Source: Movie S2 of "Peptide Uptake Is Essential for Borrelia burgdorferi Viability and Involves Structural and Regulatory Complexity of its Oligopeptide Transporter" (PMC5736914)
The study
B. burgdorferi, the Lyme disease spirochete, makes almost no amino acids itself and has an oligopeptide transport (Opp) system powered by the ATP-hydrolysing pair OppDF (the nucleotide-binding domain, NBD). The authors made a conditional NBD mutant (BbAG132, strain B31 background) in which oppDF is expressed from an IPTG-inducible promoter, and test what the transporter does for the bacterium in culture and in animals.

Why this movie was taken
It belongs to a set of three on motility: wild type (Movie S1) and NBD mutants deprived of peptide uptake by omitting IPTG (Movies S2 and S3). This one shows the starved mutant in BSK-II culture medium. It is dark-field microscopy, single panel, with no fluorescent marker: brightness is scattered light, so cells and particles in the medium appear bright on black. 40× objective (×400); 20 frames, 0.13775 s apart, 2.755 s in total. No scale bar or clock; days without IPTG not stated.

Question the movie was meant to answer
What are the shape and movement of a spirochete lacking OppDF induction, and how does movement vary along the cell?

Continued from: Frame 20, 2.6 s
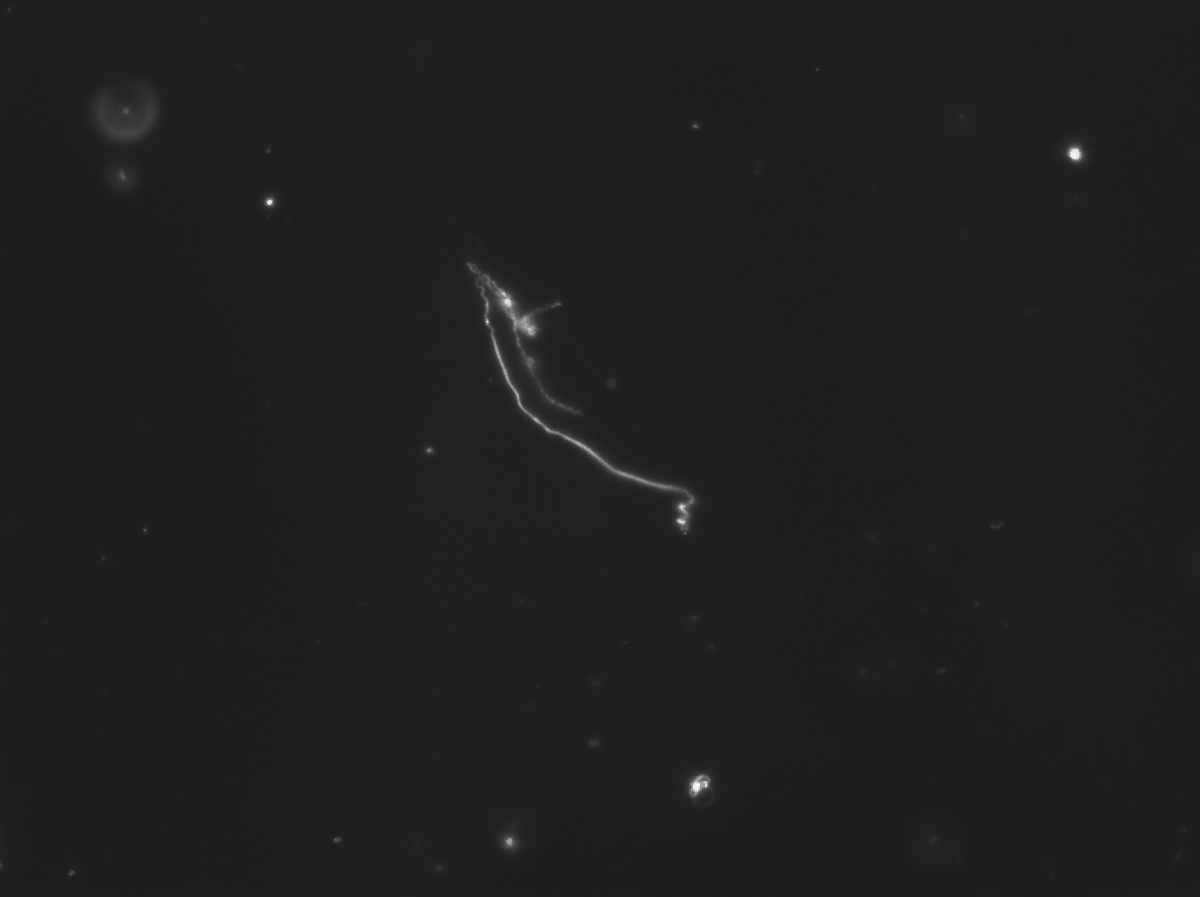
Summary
*B. burgdorferi* is known to swim with periplasmic flagella anchored near both poles. Ion-driven motors turn them, and they bend the cell into flat waves. Making these parts needs amino acids, which OppDF-powered peptide import normally supplies. In this uninduced mutant the system works only locally. At 0.0 s the cell is a long, continuous cylinder with shallow, irregular bends, one end finely bent where it enters a clump and the other in a bright tangle. By 0.4 s the free half swings while the clumped end stays put, but a neighbouring strand swings with it, so fluid probably contributed. From 0.8 to 1.7 s the free end passes through outward, hooked and compact poses, and the adjoining segment bows about a kink that keeps its place along the cell while sliding sideways. By 2.1 s the tangle resolves into a zigzag apparently continuous with the cell. It hooks again from 2.3 s and holds that pose at 2.6 s. Polar motors probably drive these strokes, but flagella and motor rotation are not visible. The cell never swims away, and the clump probably tethers it.

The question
The movie answers partly. For this cell, shape is clear: a long cylinder with little regular wave in its middle and a tightly bent free end (0.0, 2.1 and 2.6 s). Movement along the cell is also clear: strongest at the free end, weaker in the adjoining segment, and smallest toward the clump (0.8, 1.7, 2.1 and 2.6 s). Slow sideways swings of the cylinder are largely shared with the neighbouring strand, so they say less about motors. No wave is seen travelling along the cylinder, though sparse sampling could miss a fast one. The companion wild-type cell is short, beats along its whole length and moves about a quarter of its length before reversing. That contrast fits the loss of induction but does not prove it as the cause: this is one probably tethered cell with no known starvation time. The other companion mutant shows waves mid-cell as well as at its ends, so starved cells vary.

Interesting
1. The cell is more than three times as long as the wild-type cell filmed at the same magnification, so it may be an undivided filament or chain. A later review says that ablating the Opp system causes cell elongation and flagellar dysregulation (PMC11732028). Confidence is high that this cell is long, low for filament against chain. Membrane and DNA stains would test it.

2. Fine bends occur at the free pole and where the cylinder enters the clump, while the middle is smooth. Bends at the free pole are about two-thirds of the wild-type wave spacing, so this may not be a normal wave. Flagella may reach only a short way from each pole, perhaps because elongation outpaced their assembly; loss of another flagellar protein, FlgV, shortens filaments and impairs division (PMC10802407). Confidence is moderate for the pattern, low for the cause. Cryo-electron tomography or flagellin labelling, with IPTG restored as a comparison, would test it.

3. The free end keeps stroking despite presumed peptide starvation. Four hooks begin at 0.4, 1.2, 1.8 and 2.3 s, each straight from the outward pose, and release passes through the compact one. This order favours driven cycling, so an ion gradient and older motors may outlast peptide import. Confidence is moderate, because sampling is sparse and flow could contribute. High-speed imaging before and after a protonophore, with a membrane-potential dye, would test it.

